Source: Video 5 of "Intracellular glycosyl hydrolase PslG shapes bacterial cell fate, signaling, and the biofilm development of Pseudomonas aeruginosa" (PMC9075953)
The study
P. aeruginosa makes PSL, a sticky exopolysaccharide of the biofilm matrix. The gene pslG, in the psl synthesis operon, encodes a glycosyl hydrolase already known to cut PSL in vitro. The authors delete pslG or mutate its active sites, and follow single cells and biofilms by microscopy.

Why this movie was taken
It is part of a test of what purified PslG protein, supplied from outside, does to live cells of the in-frame deletion mutant ΔpslG. The image is greyscale transmitted light with no fluorescent marker; cells appear as bright rods on a grey background. Single panel. The paper's flow-cell imaging used a 100x oil objective at 30 °C. The caption states one frame per 1 s for 10 min, played at 5 fps, but the file has about 201 distinct frames, so the real interval is uncertain. No clock is printed, and the moment of PslG addition relative to the first frame is not stated. Scale bar 5 µm.

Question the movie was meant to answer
Does externally supplied PslG change how ΔpslG cells are arranged relative to one another, and if so, how and when?

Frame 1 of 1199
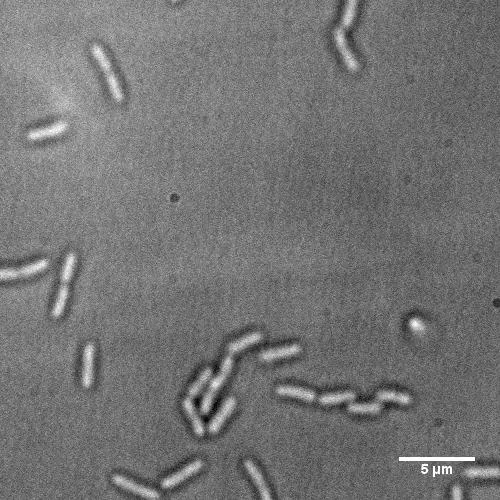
These ΔpslG cells are *P. aeruginosa* rods, each about 2.5-3 µm long, living on a surface. A rod normally elongates, builds a septum at midcell, and splits into two daughters that then drift, twitch or swim apart. The cells also make PSL, a sticky polysaccharide that holds them to the surface and to each other. PslG, a glycosyl hydrolase encoded in the same operon, can cut PSL, so a mutant lacking it may leave polymer untrimmed at the cell surface. The experiment asks whether PslG supplied from outside, which can act only on material it can reach, changes how cells are linked.

At the start many cells remain in end-to-end files. Four rods form a kinked row, a longer file beside it curves and folds back on itself, and several pairs meet at their poles at an angle. Such bends suggest finished daughters joined by a flexible link, probably PSL, rather than one undivided filament, though unlabelled light cannot show the polymer. Some straight rods with a midcell notch may simply be dividing. Single rods are also present, and one compact bright cell is probably standing on its pole. Because the time of PslG addition is unknown, this may not be a true pre-treatment state.

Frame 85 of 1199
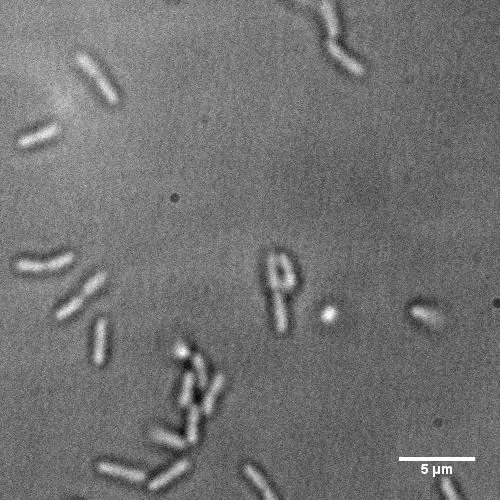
The ΔpslG files behave like rods joined by flexible hinges, and most of those links survive this interval. The folded file loosens and turns, and two cells that lay nearly in line now meet at a kink, yet about six rods still move as one group, one now standing on its pole. The four-rod file swings until its end meets the folded file's upper hinge, so contacts also form here; it then lifts out of focus and leaves. A linked group of at least three rods lands about 5 µm away, probably the same file or a piece of it.

Two contacts open. The rod beside the folded file's free end moves off, brushes past the four-rod file and stands upright alone. An end-to-end notched pair, which had drifted up to a neighbouring pair until their poles met, swings away to about 1.7 µm. Both contacts were slight, so PslG cutting a thin PSL link or simple motion could explain them. Isolated rods also tip up and lie down, and the compact cell tilts to show its length, supporting pole-first attachment. Surface hold is loose, but there is no general breakup yet.

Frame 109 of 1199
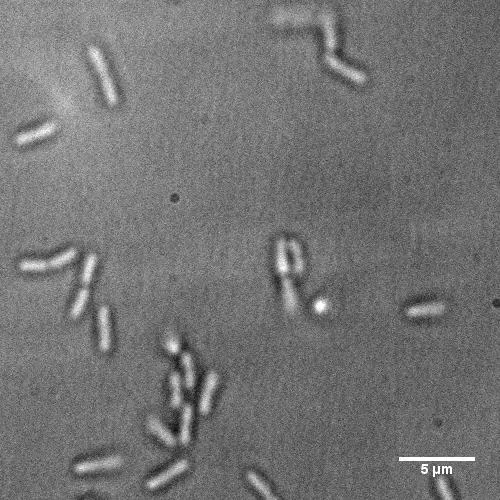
Some cell-cell contacts now give way, while most ΔpslG links still hold as hinges. Below the main group, two rods that met pole to pole at an angle come apart: the gap opens step by step as one pivots, briefly tilts and shifts away, reaching about 2 µm. Within the six-rod group, the outer rod swings and its lower pole moves slightly farther from its neighbour's. That is loosening, not yet a clear release. Such selective failure fits PslG trimming PSL until ordinary jostling can part the weakest contacts, but contacts that were never bonded would look the same.

Elsewhere links persist. The terminal cell of the three-cell group swings sideways, then tips out of focus with its inner pole still in place. Another file shows a third cell at a sharp bend. The notched pair that had swung clear of its neighbour turns back to within about 1 µm of it, bending only slightly at its own notch. The lone tilted rod lies down quickly near the end, so surface attachment also remains flexible.

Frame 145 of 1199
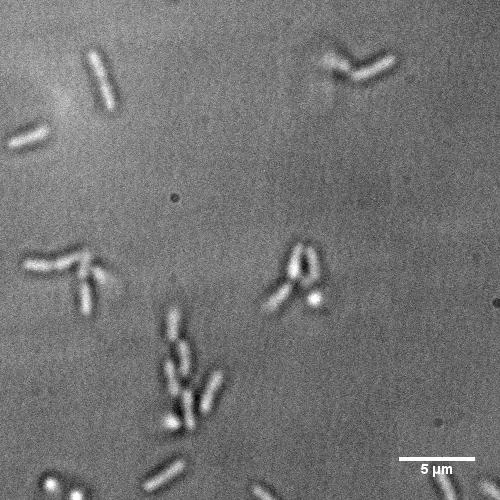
Contacts now form as well as hold: three independent ΔpslG pieces gather into one branched group. The end-to-end notched pair swings its upper pole up to the neighbouring notched pair. A free single rod, which had stood and lain by itself, advances about 2.5 µm along its side, stands up beside its upper cell and begins to lie down with its inner pole at the same junction. This meeting point is therefore not a link left by division here. If it bonds, sticky surface PSL could do it on contact; the poles may also only be touching.

Older links keep acting as hinges. In the six-rod group the lower side rod swings outward, then stands up beside its neighbour's pole, and the standing end cell lies down late, restoring a pole-to-pole line. In the three-cell group the terminal rod settles back into focus on the other side with its inner pole in place, while the side-by-side pair opens at one end only.

Elsewhere one rod turns, stands up, lies down elsewhere and then disappears, probably detaching or swimming off. The longer rod freed earlier vanishes as an upright cell appears about 3 µm away, plausibly the same one. No firm link visibly breaks here.

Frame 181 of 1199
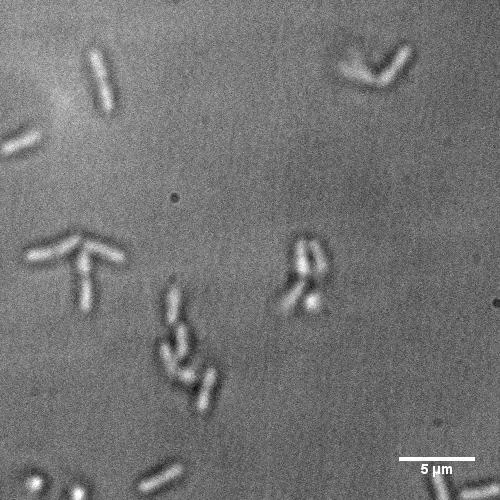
Most ΔpslG contacts still hold. In the main group the side rod at the lower end lifts into a broad out-of-focus arc below its neighbour's pole; then that neighbour tips up as a short bright body, and the side rod is no longer visible. The arc starting at the shared pole suggests the two lifted together, still joined, though a release out of focus is possible. The outer rod stays on the surface, with the tipped neighbour now turned toward its upper pole.

Other contacts act as pivots. In the branched group, the single rod that has just arrived lies down and swings through a wide arc with its inner pole at the junction. The lower rod of the three-cell group swings inward, then back out, and the V-shaped pair, with a faint third cell lifted behind it, closes its angle while shifting about 1.5 µm. A separate notched rod lifts one end and settles again intact.

Free rotation suggests soft, narrow polar attachment rather than shared cell wall. A junction made by contact pivots just as the older links do, so hinging alone does not show that two cells are daughters held by PSL since division.

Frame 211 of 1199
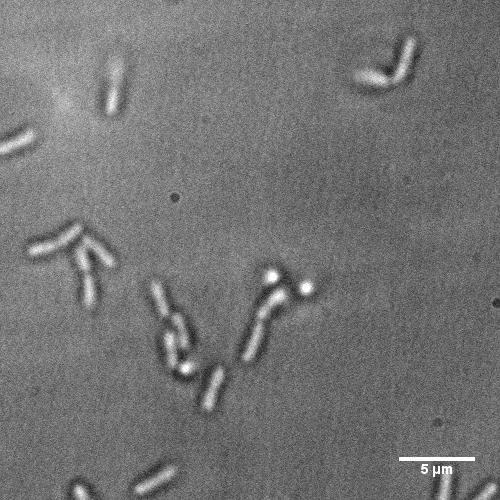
The main ΔpslG group now loosens at its lower end. As the tipped neighbour stands upright, the outer rod is left about 1 µm clear of it, and the gap persists. That is a likely release, and PslG thinning a PSL tether would explain it, but the neighbour's withdrawal from the contact could also open it. The rest of the group straightens slightly and holds.

The central group unfolds quickly: its lower rod swings outward, and four rods briefly form a hooked file. The apparent side-by-side pair was therefore a fold in a longer chain, and four linked cells fit the four-rod file seen at the start, carried here with its links intact. The standing cell beside it is the single rod that moved off alone early on; the chain came to rest next to it. Two rods then remain end to end, with a second cell now standing just beyond their upper end. Another rod blurs and is lost from view, so the chain may be breaking there, although a link could lie out of focus.

The V-shaped pair closes its angle intact, and the branched group stays together as one arm swings inward.

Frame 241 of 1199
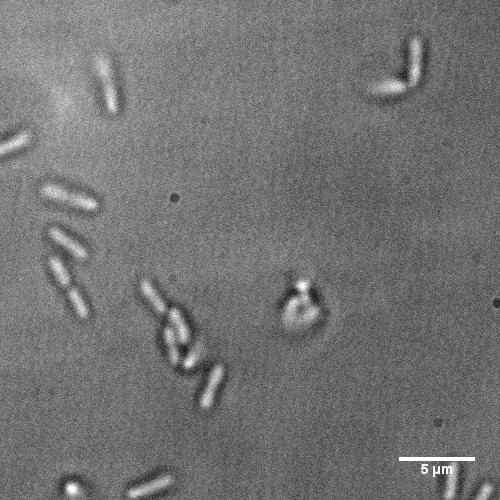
The branched ΔpslG group now falls back into the three pieces that had earlier come together. Its upper notched pair first swings across the junction, then within a few frames rotates away and ends about 2 µm clear, all cells in focus. The single rod also draws away from the end-to-end pair, opening a narrower gap. The two notched pairs stay whole. Because this junction had formed by contact, its loss says little about links left by division: PslG stripping sticky PSL from the touching poles would fit, but poles merely pressed together would separate the same way.

The central chain does not disperse. Its own standing cell tips and folds alongside the file, then the chain lifts off the surface and reappears balled up against the single standing cell, which barely moves. That cell was separate before the chain arrived, so it may hold the chain by a new bond or only touch it.

In the main group the standing cell tilts down, but the outer rod stays separate. The V-shaped pair only pivots.

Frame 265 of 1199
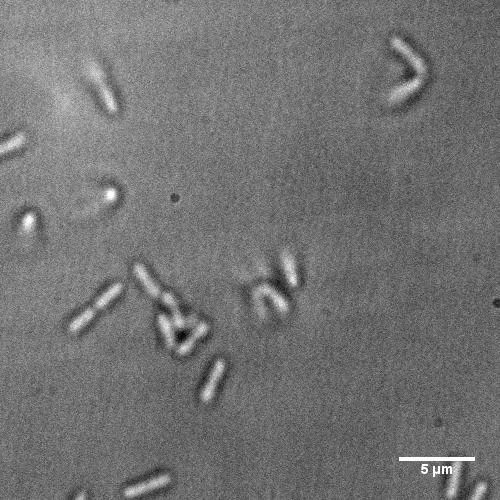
The ΔpslG pieces of the branched group now go separate ways, so their contact did not hold them for long. The single rod stands up, then moves farther off. The end-to-end pair lifts out of focus and comes back down lying flat, about 2 µm away beside the main group, with its own link intact, while the upper notched pair swings up onto one pole. These pieces end roughly 6 µm or more apart. Cell motion or flow does the separating; whether PslG first removed PSL between them cannot be told. The surviving pairs may be unfinished divisions or keep better-protected links.

The central chain opens from its ball into a ring and then, late and fast, a hook partly out of focus. The tilting single cell beside it lies down slightly apart, as expected if it was only touching, though a link could be hidden out of focus.

In the main group the tilted cell lies down, and a further rod comes into focus across the top, closing a triangle. It is plausibly the side rod that lifted out of view earlier, which would mean that link held. The outer rod remains detached. The V-shaped pair again only pivots.

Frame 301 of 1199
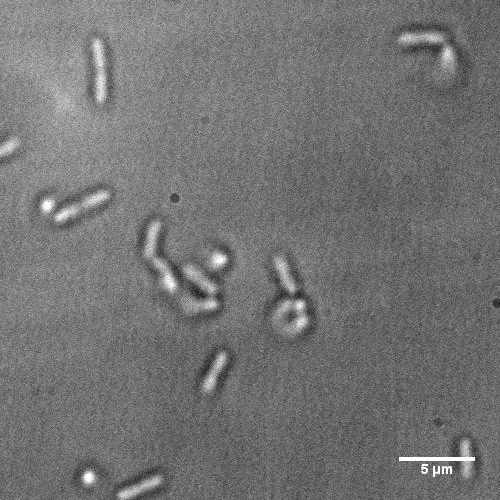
The ΔpslG main group now opens from a closed triangle. The cell bridging its top side stands on its pole, then in the last few frames the file swings apart: the upper two-rod arm ends in a bright tilted body, while two other rods lie as a folded pair about 1 µm away. A junction may have failed, as PslG thinning PSL would allow, but a tipped cell could still bridge the gap.

The end-to-end pair turns and leaves the surface, showing that a piece can disperse with its own link apparently intact. At the same moment a cell appears standing between the groups; its origin is uncertain. The upper notched pair lies down almost touching the standing single rod, so pieces that parted can also meet again.

The central hook recloses into a ring, and the former standing cell lies with one pole against it. This contact outlasts the ring's folding and lifting, so it may be more than chance touching, even though the two were separate at first. The V-shaped pair opens its angle and tips one arm without parting.

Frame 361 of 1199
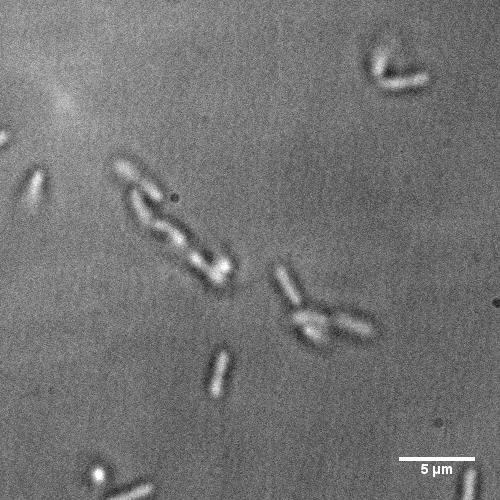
The main ΔpslG group proves still joined, so the junction I suspected had failed at frame 301 was probably bridged by its tipped cell. The group unfolds into a continuous zigzag file, then its far end cell swings wide and folds back upright. The standing cell of uncertain origin tilts and ends up touching this end, though contact alone does not show a bond.

The previously released notched pair leaves the standing side rod, drifts several micrometres and meets the main file's upper pole, then slips alongside it. A released pair can therefore regain contact, but this sliding argues against an immediate firm bond. A separate notched rod leaves the surface.

The central ring persists as a closed triangle, then opens late and fast, one arm swinging outward while its cells stay close and the former anchor keeps contact. The V-shaped pair turns widely, partly leaves view and returns joined. PslG, if present, has not cut these remaining links, or they are not purely PSL.

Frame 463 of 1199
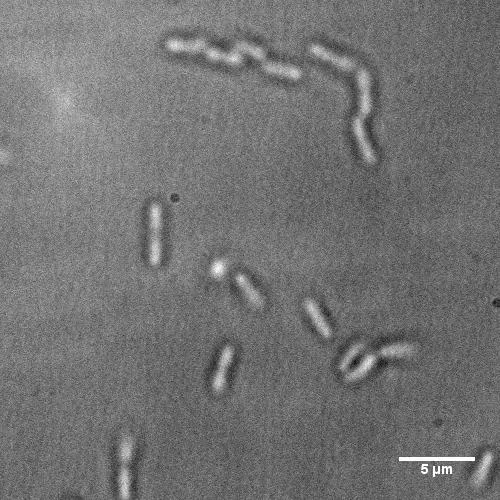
The ΔpslG groups now break into fragments, but many individual links survive. The central ring leaves the rod that had been lying against it: that rod stays nearly in place while the chain shifts several micrometres as a unit, opening a clear in-focus gap of about 4 µm. This rod was independent before the chain arrived, so a contact made during the movie is lost, not a division link; the chain, showing three cells, then repeatedly pivots and folds without parting. The main group moves away from a rod at its lower end, which stays briefly beside the standing cell; that rod, or another, later lies free about 2 µm off and then comes up to the standing cell. The visiting notched pair swings clear of the group, still whole as it tips up and lies down.

The main file refolds, then within about one image unfolds into an extended chain about 8 µm long. PslG thinning PSL at the weakest junctions fits this piecemeal loss, with cell motion pulling pieces apart, but motion alone is not excluded. The V-shaped pair settles flat as a file of three rods; its third cell had been seen only as a blurred arm.

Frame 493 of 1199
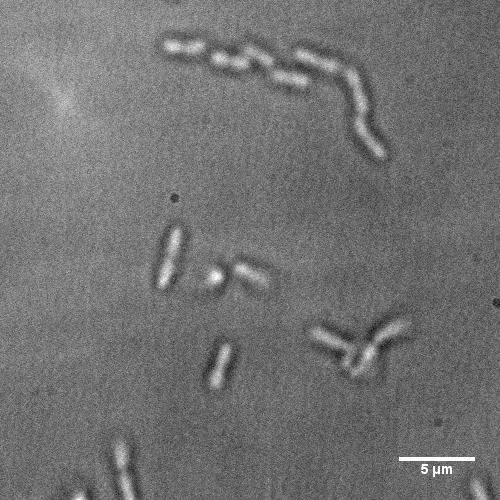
The ΔpslG fragments mostly pivot and brush past one another, with just one new candidate release. In the upper file, the notched end rod draws away from its neighbour; the gap grows steadily but is still under 1 µm, so PslG may have weakened that junction, or the hinge has only stretched. This rod, about 2.5 µm long, stays whole across its notch, probably because it is one cell with an unfinished septum that PslG cannot cut.

Other contacts form again. The single rod that the central trio had left closes on it until their poles meet, so its earlier departure does not prevent renewed contact, and nothing here shows a bond. The trio's outer arm swings up fast and partly returns, still joined. The three-rod chain comes alongside the upper file without clearly joining it, its lower rod kinking outward at an intact hinge.

Beside the standing cell, a rod tips nearly upright, then lies down at a new angle with its inner pole little moved, as expected for polar attachment. The longer notched rod shifts about 2 µm intact.

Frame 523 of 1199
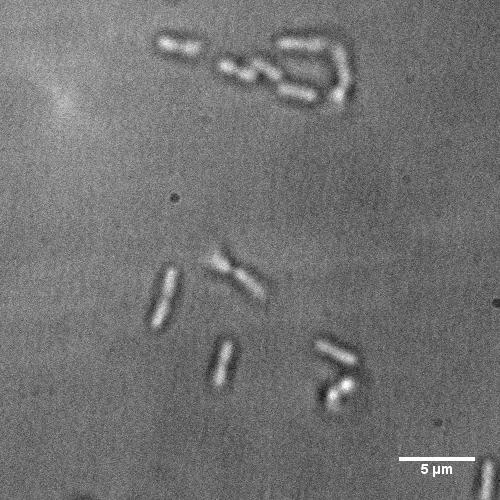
The upper ΔpslG file is now truly shortened: its notched end rod, whose junction might only have stretched, moves off until about 1.5 µm separates it from its neighbour, with both sides in focus. Because this cell sat in line in the file before the gap opened, it is among the better candidates for a division link giving way. PslG thinning a PSL tether there remains the likely but unproven cause. The rod is still whole across its notch, and so is the longer notched rod as it shifts about 2.5 µm.

Renewed contact proves weak in the central group. The trio's outer arm swings up, then the trio folds quickly into a compact, tipped cluster, leaving the returned single rod nearly in place about 1 µm away. That contact was probably touching rather than bonding, though the trio's third cell is now hard to distinguish.

The three-rod chain's end cell swings inward, then abruptly tips, so the chain curls toward the upper file with its visible hinge intact. The standing cell lies partly down, its pole almost meeting the rod beside it; they could be joined or merely touching.

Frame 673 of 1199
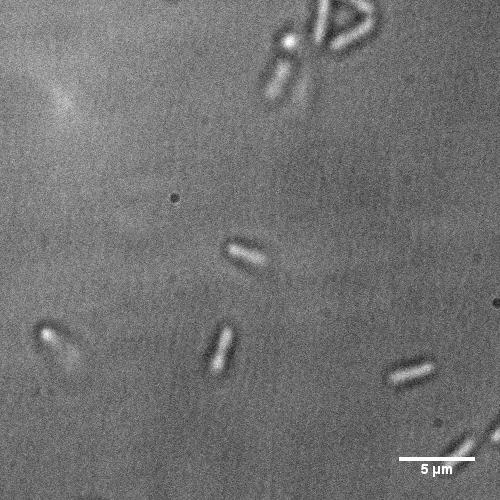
The ΔpslG groups now thin into smaller pieces, and the upper file visibly loses a cell. The file swings outward, and its end rod parts from its neighbour: the junction is closed in one image, open by about 1 µm in the next and by about 3 µm in the one after, when the rod stands upright alone. It later lies down and is gone by the end. PslG thinning a PSL tether fits this quick parting of an in-line junction. The file's two remaining cells then swing about each other's poles, still meeting when last seen.

In the central pair, the cells pivot around their meeting poles; one stands up, flips to the other side, and disappears, leaving its partner in place. These two were over 2 µm apart before they met, so this is loss of a contact made here.

The compact trio moves away from the single rod and unfolds into at least three connected rods before leaving view. The single rod later drifts off alone. The three-rod chain folds into a triangle against the upper file and keeps its links. The released notched rod stands up, then vanishes, probably by detaching. Separation remains selective.

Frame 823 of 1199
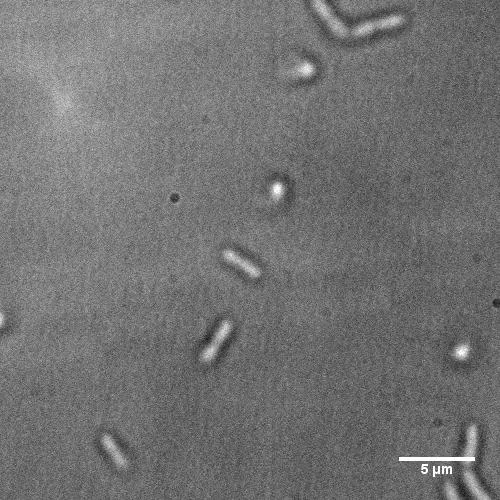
The ΔpslG population in view is now mostly single rods, and the upper file is fully dismantled. Its last two cells, still meeting at their poles at first, separate, both standing on one pole. One stays tilted near the three-rod chain, about 3.5 µm clear; the other moves away, lies down as a slightly bent, notched rod, then stands again, about 8 µm from the first. PslG trimming PSL tethers, with motility or flow carrying pieces apart, would explain this, but without an untreated control, loss of loose contacts remains possible.

The notched rod survives its move, probably as an unfinished division. The upper chain opens into a V and keeps its visible hinge, and a jointed file at the lower edge also pivots intact, so some links still resist.

Isolated rods, including a newly arrived one, tip, pivot and settle without joining others. One is the roughly 4 µm notched rod that has already visited and left two groups; it tips on one pole, lies flat again with its notch unbroken, and finally leaves view, so its midcell link resists throughout.

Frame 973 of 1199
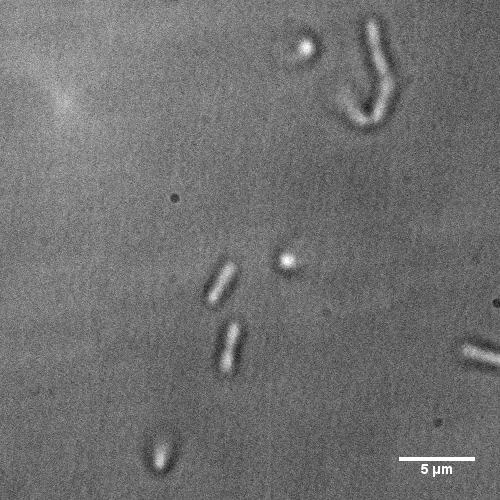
The ΔpslG rods that have already separated stay independent, while the one chain still in view stays linked. That chain slides about 5 µm further into view and again shows its three rods hinged at two junctions, so the "V" at frame 823 was only its visible part. It flexes from an open U to a narrow hook, its free arm lifting out of focus, yet neither junction opens. If PslG is present, these links are cut slowly, are poorly accessible, or do not depend on PSL alone.

The released cell beside the chain lies down, showing a midcell notch, then stands close to a chain corner and moves off to nearly 4 µm. That near contact leaves no bond. In the centre, the bent rod lifts off the surface and apparently lands a few micrometres away beside the standing cell; the two come within about 1 µm, one lies down as the other stands, and they remain apart. The single rod that left the central trio, upright until now, lies flat near the edge and drifts outward.

The jointed lower file leaves view, so its loss is not evidence of cutting. No clear new release occurs.

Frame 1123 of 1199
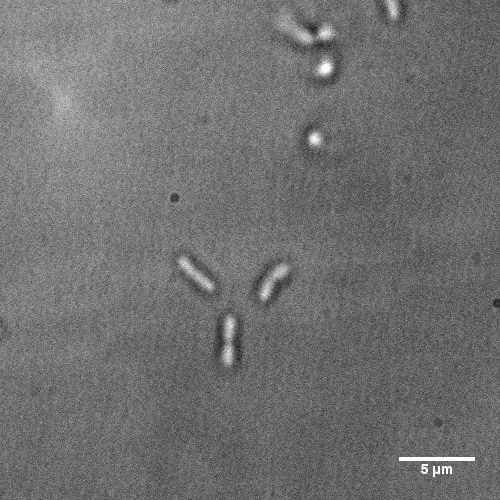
The last ΔpslG chain now loses a cell, after both of its hinges held through repeated folding. Its three rods turn as an open square and close into a triangle; the file then lifts and collapses against the neighbouring standing cell, which hardly moves. One chain rod still lies flat and touching the others, then in the next image stands alone about 2 µm away, and the gap widens to about 6 µm by the end, with no visible bridge. The neighbour, once independent, is now part of the tipped cluster, which reopens as a tilted rod meeting a short upright body at its pole, with the neighbour about 1 µm beyond. So one link fails while a new contact forms. PslG finally thinning a PSL tether would fit, but the strong folding just before could also have pulled the rod free. A rod entering at the edge is of unknown origin.

The central standing cell lies down as a bent rod, shifts and tips, while its neighbour rotates; neither joins the notched rod below. That rod's midcell constriction now looks sharper, which supports unfinished division, though a change in tilt could add to it. The tilted lower rod leaves view.

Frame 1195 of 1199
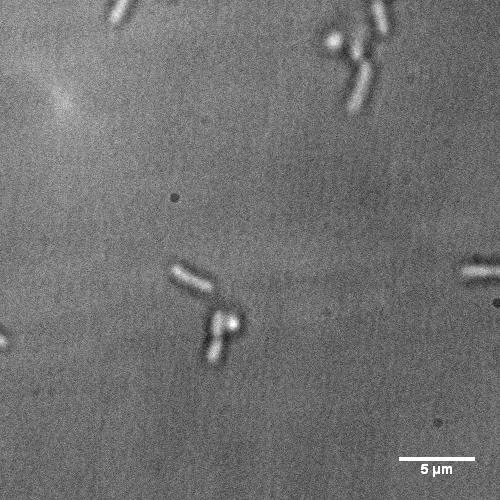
The ΔpslG cells at the last chain stay grouped, but not as the original file. The upright neighbour comes back against the two remaining chain rods almost at once, and three rods turn together, largely lifted out of focus, before reopening as a flat rod meeting a tilted one at its pole, with an upright cell about 1.5 µm away. Three arms are what two chain rods plus the neighbour would give, so the chain rod that stood apart has not visibly rejoined. That farther cell disappears early, and a blurred rod seen briefly lower down may be it drifting off. The remaining link between the two chain rods resists, and contact with the neighbour has lasted through much turning, so either a new bond or crowding holds it.

In the centre, the bent rod stands up and touches the notched rod's upper pole, then slips along its side. This is new contact without evidence of a bond. The notched rod now kinks slightly at its constriction, as expected late in division.

Rods of unknown origin enter at the edges. The movie ends mostly with separate cells and one resistant group: consistent with PslG selectively loosening PSL links, but without a control, not proof.

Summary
ΔpslG daughters probably stay linked after division because untrimmed PSL, or another flexible material, bridges their poles; PslG supplied from outside could cut that PSL. In Video 3 of this study, daughters of the inducible-psl ΔpslG strain grow into a chain with poles still joined, which supports division as the source of such files. Frame numbers are the safest times. About 200 distinct images span 10 min if the caption's duration holds (minutes below), or only about 3.3 min at one image per second.

At frame 1, many rods sit in kinked or folded files. Through frame 181 (about 1.5 min) most links act as hinges; a few weak contacts part, and others form. A branched group gathers from three separate pieces by about 151 and falls apart again at 229-241 (2 min). The main file stays joined to 361 (3 min), then comes apart from its ends: one end rod is clear by 523, the other leaves at 631 (5.3 min), and its last two cells part by 691 (5.8 min). The four-rod file probably becomes the central chain, which holds at least three cells until it leaves view. A three-rod chain keeps both hinges until 1075, then loses one rod by 1081 (9 min). Breakup is gradual and selective, with cell motion or flow carrying pieces apart.

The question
The movie answers partly. ΔpslG cells go from linked files to mostly separate rods, piece by piece, over minutes and without visible lysis. The best evidence is separation of cells that were in line in a file: the main file's ends (481-535 and 625-637), its last pair (by 691), and the three-rod chain's rod (1075-1081, 0.2 to 2 µm in one image, later 6 µm). The branched group, the rod left by the central ring (367) and the central pair (637-649) look as clear, but those contacts had formed during the movie, so they do not test division links. PslG cutting PSL tethers fits. It is not proof: PSL is unlabelled, the time of PslG addition is unknown, and there is no untreated or catalytically dead control. Video 4, another strain whose caption names no treatment, also shows files coming apart, with several-cell files left after 30 min. Cell area in view falls by nearly 60% here as groups leave, so fewer chains overstates cutting. In other work, 50 nM PslG removed about 75% of a biofilm in 30 min, and added PslG made cells move faster (PMC7237758), so faster motion could itself help pull contacts apart.

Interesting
1. Links differ in resistance. One file is taken apart completely while a three-rod chain beside it refolds for most of the movie before losing one cell, and notched rods never break at the notch. Notches may be unfinished septa; resistant hinges may hide PSL or use another material. Another study found that deleting pslG lowers PSL by up to 80% (PMC6813494), so links could also vary because cells carry little, uneven PSL. The difference is clear, its cause uncertain. Test with membrane dye, PSL-binding lectin and a PslG dose series.

2. Contacts made during the movie can pivot like old links. The branched junction turns freely for about 80 frames, and the central chain keeps touching a once-separate rod from about 235 to 361, yet both part; the single rod's second contact (about 487-511) and the notched rod's visit (337-397) are also lost. Poles may be briefly sticky, or PslG may prevent firm bonding. Moderate confidence. Test by mixing two differently labelled ΔpslG strains, with and without PslG, and scoring mixed chains.

3. Rods repeatedly stand on one pole, often just as they separate or before vanishing (631-691, 1081-1147). Polar attachment is clear; a role in pulling links apart or detaching is a guess. Test with flagellum and pilus mutants, flow on and off, and 3D tracking.

